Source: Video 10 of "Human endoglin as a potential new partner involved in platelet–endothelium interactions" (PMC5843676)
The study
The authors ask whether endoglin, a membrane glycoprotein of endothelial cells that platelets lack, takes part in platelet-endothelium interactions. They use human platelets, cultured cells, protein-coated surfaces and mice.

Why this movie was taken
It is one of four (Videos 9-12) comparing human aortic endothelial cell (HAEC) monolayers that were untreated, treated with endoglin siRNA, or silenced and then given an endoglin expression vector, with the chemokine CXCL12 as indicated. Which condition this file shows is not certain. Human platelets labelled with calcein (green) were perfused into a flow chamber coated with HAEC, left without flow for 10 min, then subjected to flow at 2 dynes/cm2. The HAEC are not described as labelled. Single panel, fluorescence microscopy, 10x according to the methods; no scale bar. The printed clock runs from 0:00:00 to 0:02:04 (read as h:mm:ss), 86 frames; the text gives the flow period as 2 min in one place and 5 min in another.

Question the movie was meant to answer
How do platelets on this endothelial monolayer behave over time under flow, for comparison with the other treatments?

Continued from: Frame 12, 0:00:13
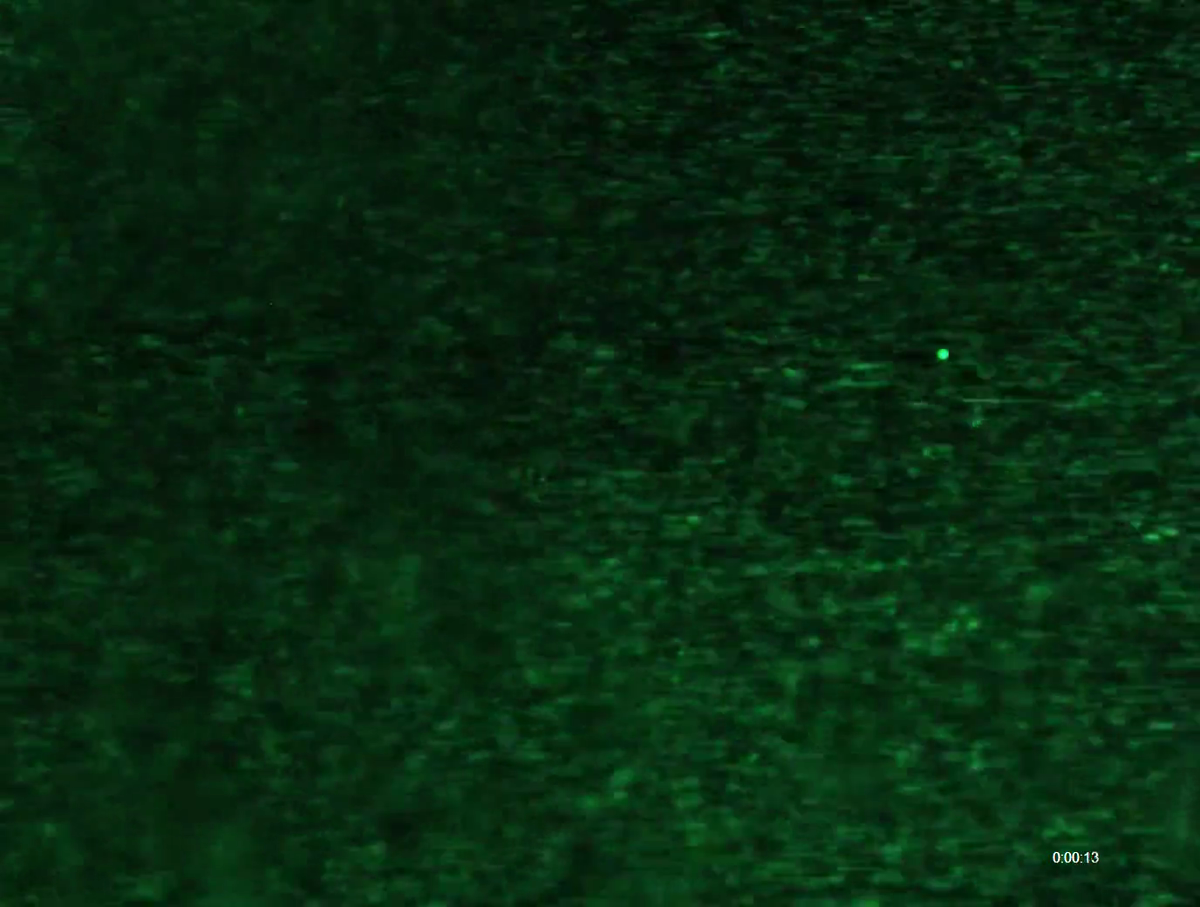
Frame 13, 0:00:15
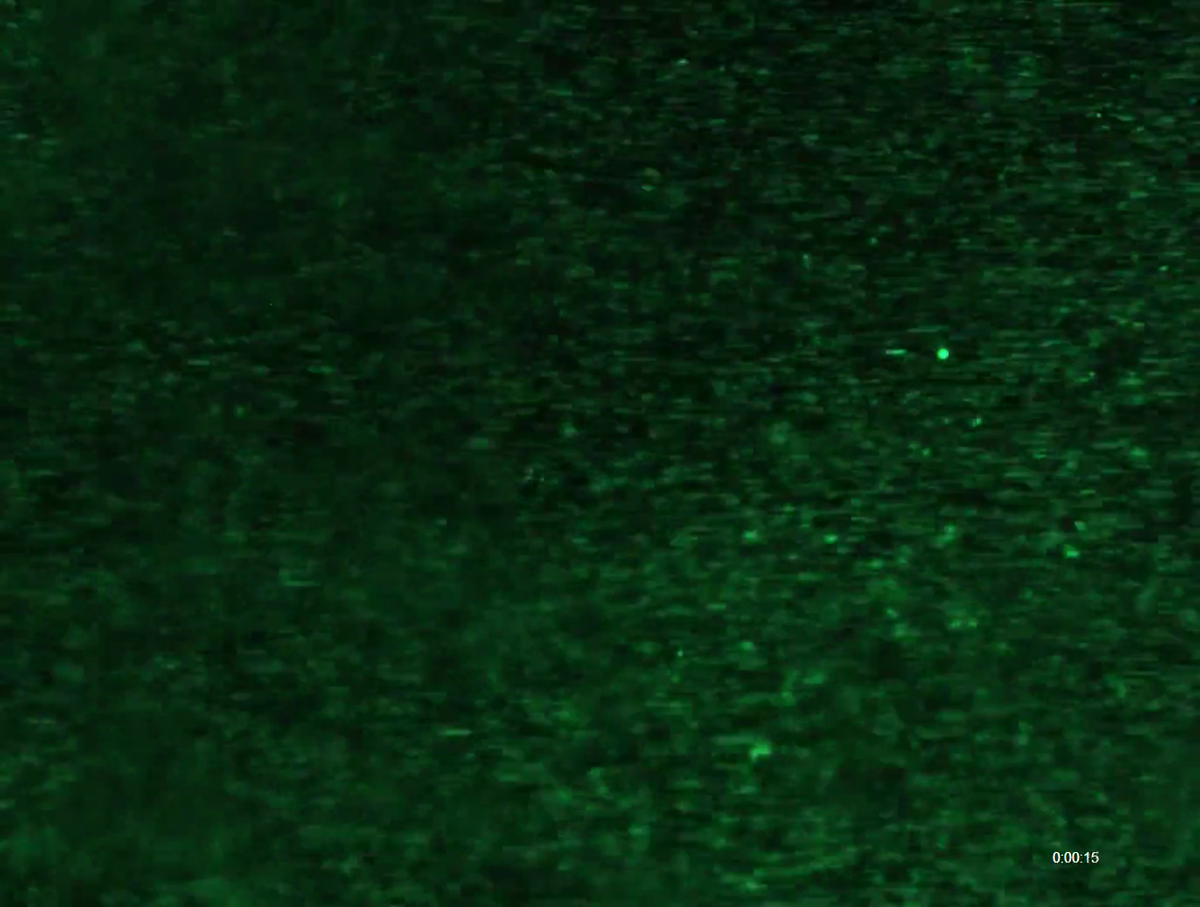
Most bound platelets keep their grip, while more platelets now appear compact on the same stretch of monolayer. The brightest body, the two compact platelets nearest it and at least two points of the oblique cluster hold position for another two seconds. The cluster is no brighter, so its earlier brightening was probably overlap or haze rather than recruitment.

Between and beyond these sites, several compact bodies have appeared where little was visible before. One coincides with a faint earlier point, so it may be a bound platelet unmasked or joined by a passing one. The others could be slow platelets near the endothelium, brief tethers or new captures; earlier bodies of this kind mostly vanished, so only persistence would show a real rise in adhesion.

The bright pair at the edge has gone, supporting transit. A short, bright streak in line with the brightest body is probably a passing platelet and has not visibly attached to it.

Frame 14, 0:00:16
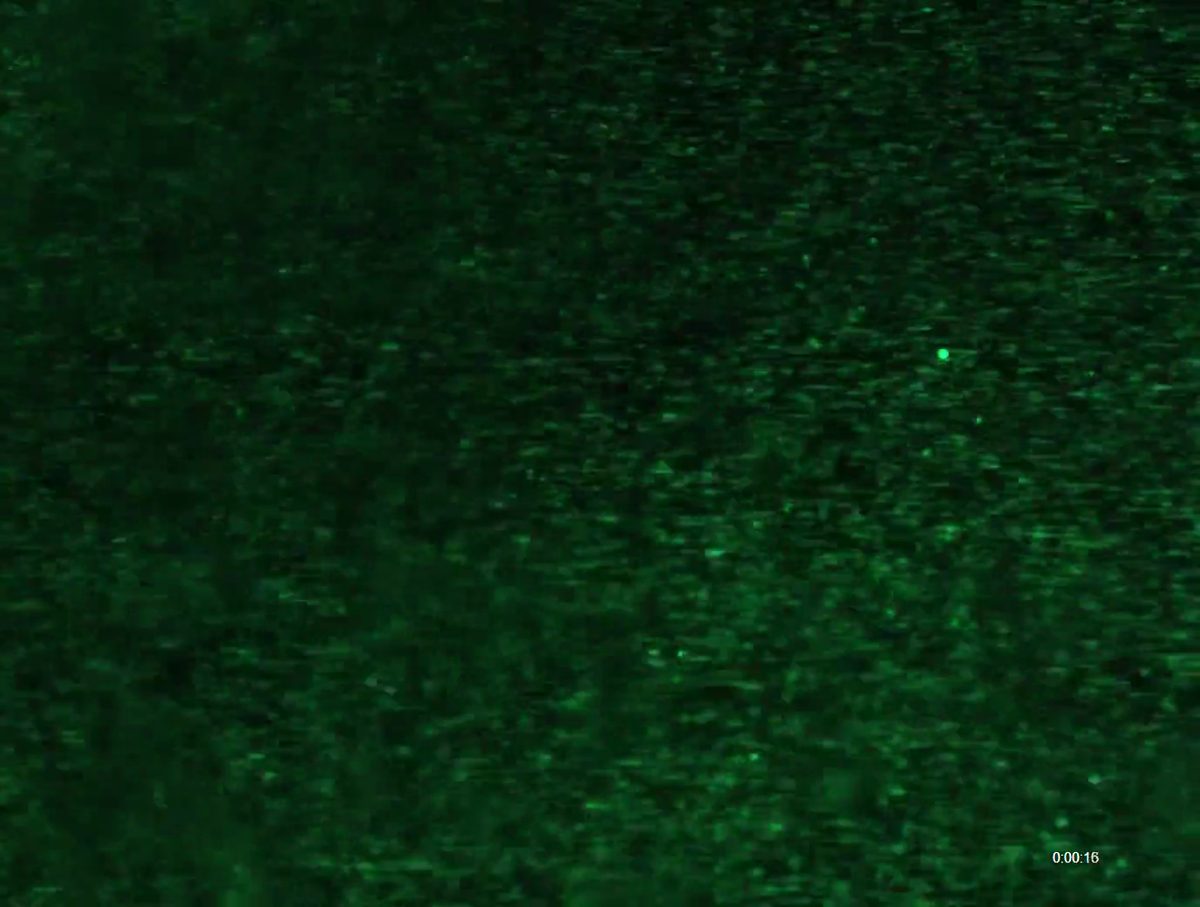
Contact with the monolayer again proves mostly short-lived, and the apparent rise in compact platelets has not lasted. Several of the bodies raised at 0:00:15 have left their places within this second, including two prominent ones in the denser region, which favours slow transit or brief tethering over new firm adhesion. A minority remain: one bright patch has been replaced by a smaller compact point almost at the same site, perhaps a bound platelet that others had been overlapping, though a different platelet is possible.

The brightest body and its two nearest compact neighbours hold, as do several faint points farther away, so their bonds still exceed the drag. The short streak in line with the brightest body has gone and the body has not enlarged, so that platelet probably passed without joining it.

One held platelet now has a compact companion beside it along the flow axis. It could be a fresh capture, perhaps aided by the bound platelet, or simply in transit.

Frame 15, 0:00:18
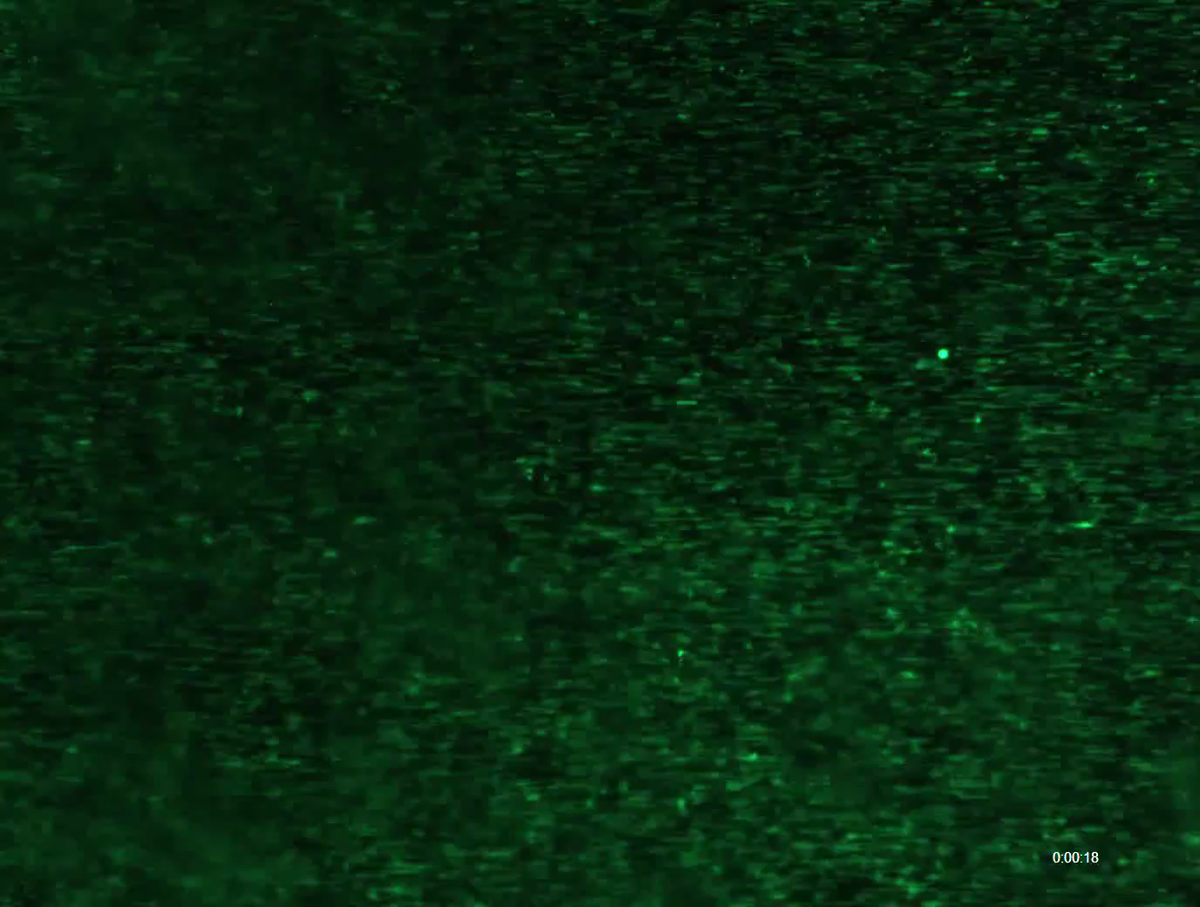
Flow has tested last second's candidate captures, and most have failed while the established bonds hold. The compact companion beside one held platelet is gone, but the held platelet remains, so the companion was more likely in transit or briefly tethered than recruited. Two compact bodies near the far edge of the denser region and a bright short one within it have also left their places.

The brightest body, its two nearest compact neighbours and several scattered points, including a few on the dimmer side, keep their positions for another two seconds. At one site a hazy patch has resolved into a compact point, again fitting a bound platelet that passing ones had veiled.

Free platelets form crisper parallel streaks, but these are no longer than before; the file sharpens here through its compression, so this is not evidence of faster flow. A faint, hazy body now lies beside the brightest one; it may be passing or newly tethered, so aggregate growth remains unproven.

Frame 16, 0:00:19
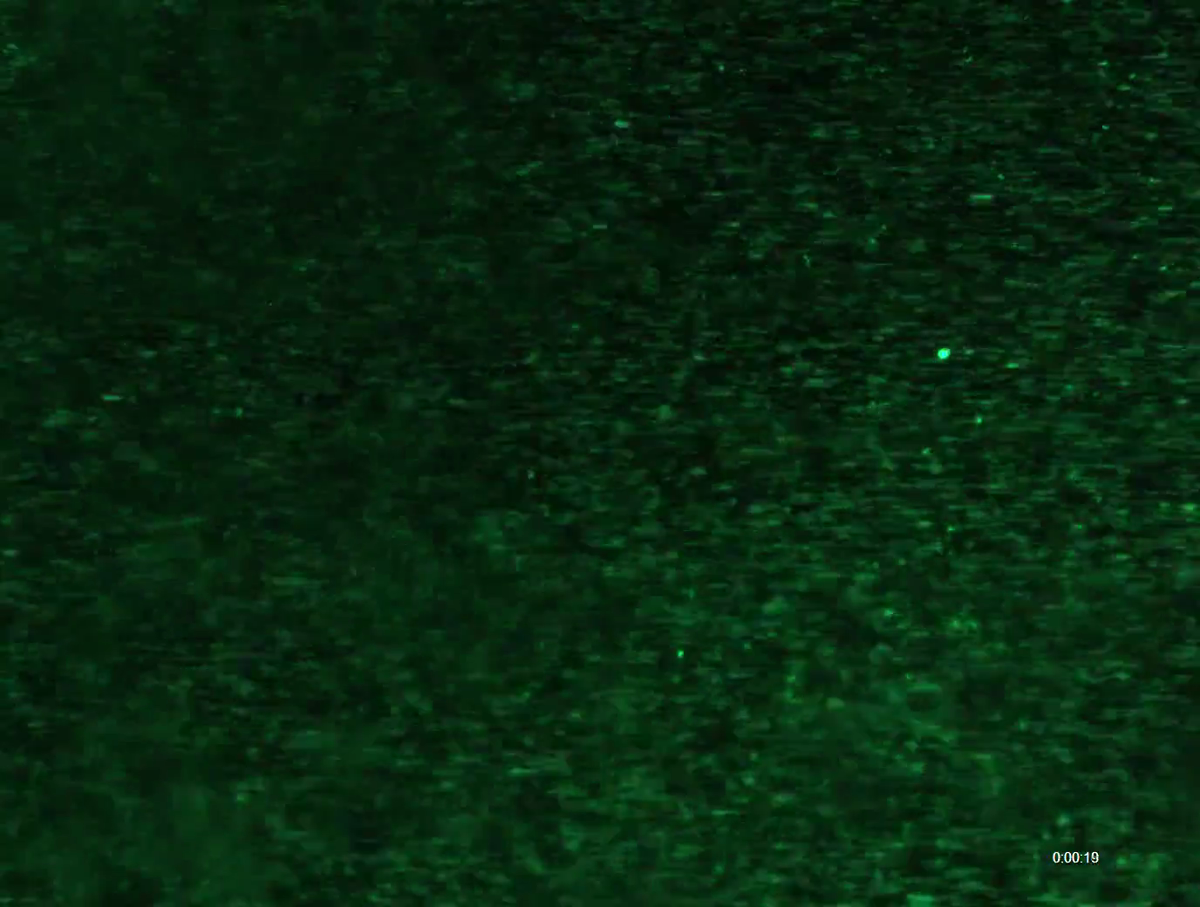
Established bonds survive another second of drag, and the faint body beside the brightest one was not recruited: it has gone, leaving no sign of aggregate growth. The brightest body looks slightly drawn out but has not moved appreciably, so a platelet passing across it explains this better than creeping or spreading.

The compact neighbour nearest it, the held platelet deep in the denser region and several dimmer points keep their places, including a couple on the dimmer side. The deep one now stands alone as a single compact point because the fainter material trailing it has gone, so that was probably passing or briefly tethered platelets. Several bright short bodies and a long streak have also left, again fitting transit.

Free platelets' streaks look hazier, but their length is unchanged, so flow speed near the surface has probably not changed either. The total signal falls by only about 2%, so there is no mass detachment, and the bound platelets remain.

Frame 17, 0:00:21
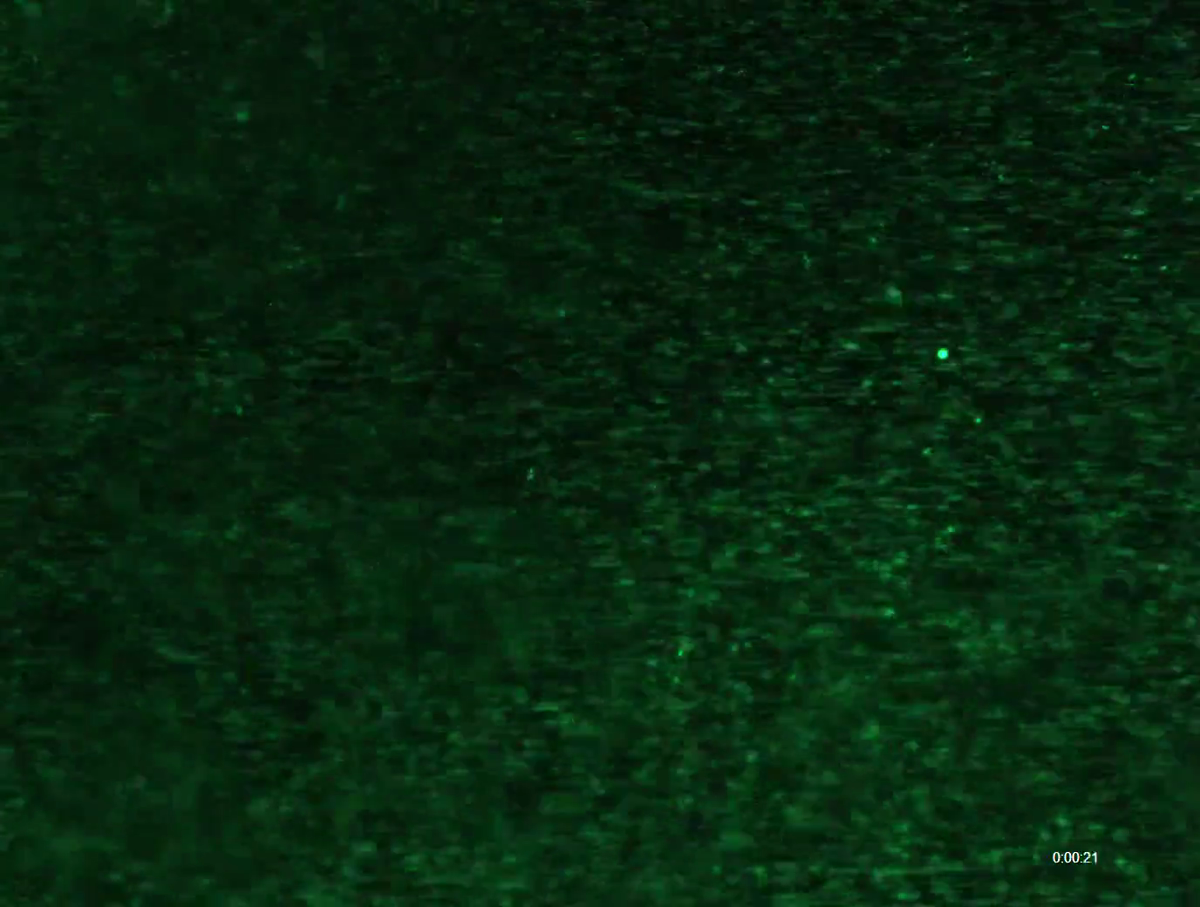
Adhesion stays confined to the established sites, and these bonds withstand two more seconds of drag. Across the whole field roughly 150 point-like sites have persisted since 0:00:04, against well over a thousand bright points at clock zero, so the bound platelets are a minority but a widely spread one. The brightest body is round again and has not moved, so its drawn-out shape at 0:00:19 was not spreading or creeping. Its nearest compact neighbours, the points farther into the denser region and two on the dimmer side also hold.

The deep held platelet looks dimmer and has hazy material beside it, perhaps passing platelets. A point close by, faint before, is now clearer in the same place, so my description of that platelet as standing alone was too strong: a second platelet was probably bound there already.

Between the other held points, a loose group has brightened where faint points already lay, which could be overlap, slow platelets or early recruitment. A comparable bright patch nearby has faded, and several bright short bodies have gone, so retention shows no clear net rise. A hazy body near the brightest one is new and unproven.

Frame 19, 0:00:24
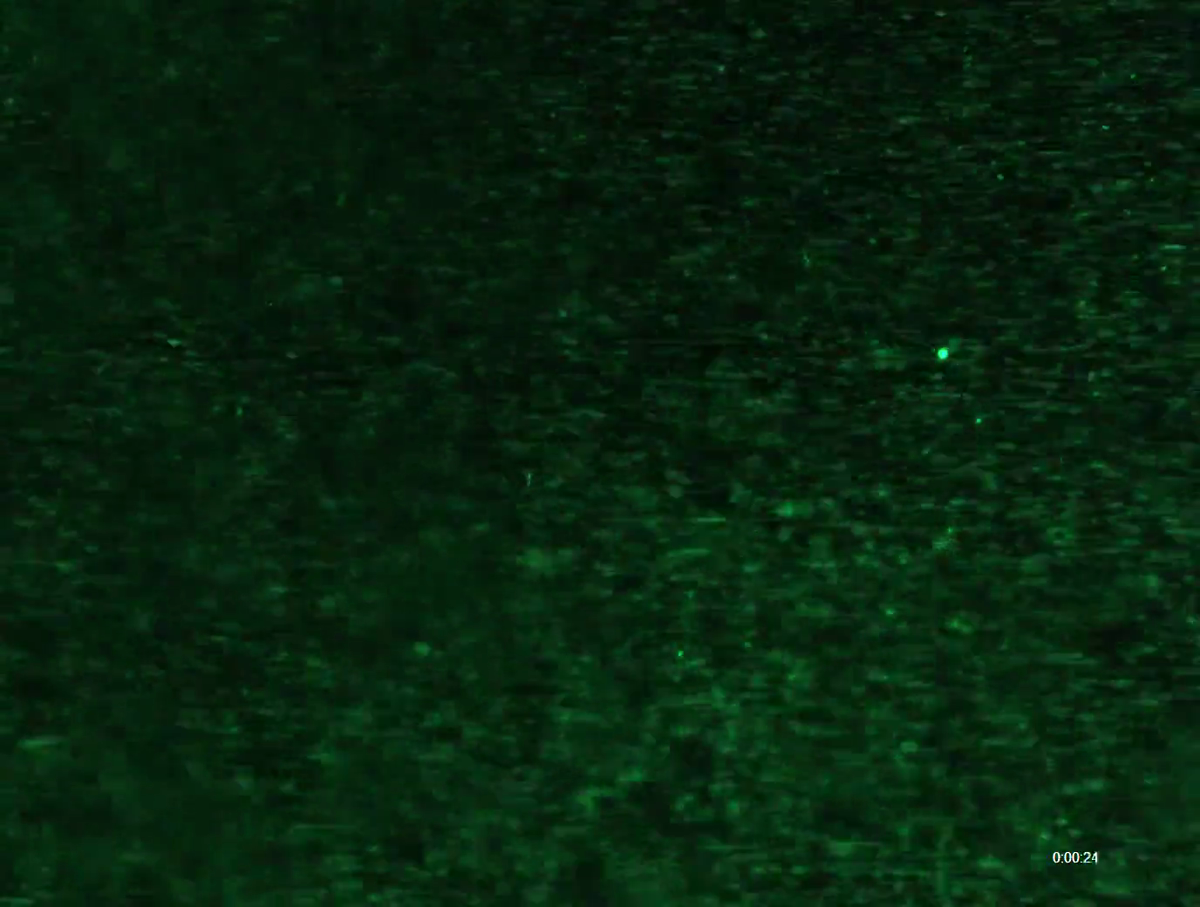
Local turnover continues around a stable bound population. Over three more seconds of drag the brightest body, its nearest compact neighbour and the deep held platelet keep their positions, as do several fainter points, including two on the dimmer side. The second neighbour has dimmed to a trace at the same site, more likely veiled than released.

The loose group that brightened at 0:00:21 has dispersed, so it was probably overlapping or slow platelets rather than early recruitment. The hazy body near the brightest one has also gone without joining it. The second platelet beside the deep one can no longer be seen; it may have let go, although earlier reappearances argue for caution.

A small hazy group farther into the denser region has instead grown clearer at a fixed site where faint material already lay. Platelets may be accumulating or tethering there, perhaps on a more adhesive patch of endothelium, but its diffuse outline could equally be loosely held or out-of-focus platelets.

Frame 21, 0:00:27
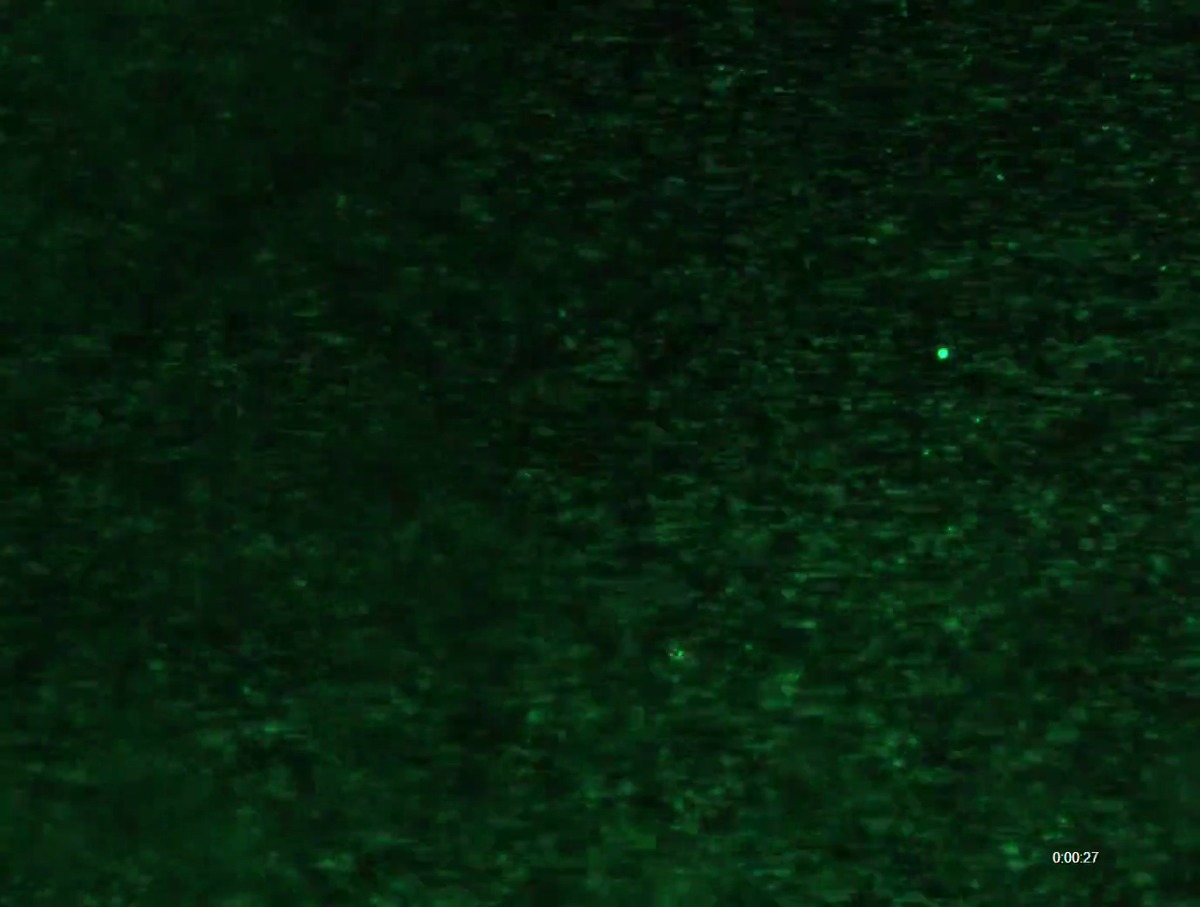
Flow continues to turn over loosely associated platelets while firm attachments survive another three seconds. The haze of free platelets is now clearing: the total signal has dropped by about a fifth since 0:00:16 while bound points stay, so the dense cloud of unattached platelets is probably washing out. The brightest body has not moved or grown, and its nearest compact neighbour remains at its site, although dimmer. The second neighbour, reduced to a trace at 0:00:24, is again visible in the same place, which supports veiling rather than release.

The small hazy group that seemed to be gathering at a fixed site has lost most of its diffuse material and left a compact point. A bound platelet temporarily overlain by passing or loosely tethered ones now explains it better than lasting accumulation.

The deep held platelet shows the opposite change: faint material appears beside it, then it becomes a hazy, multipoint patch at the same site. Free platelets may be tethering to it or to nearby endothelium, but overlap or blur and compression could give the same look, and similar patches have dispersed before. A faint point a little way along the flow axis holds throughout. Nothing yet shows a sustained rise in adhesion.

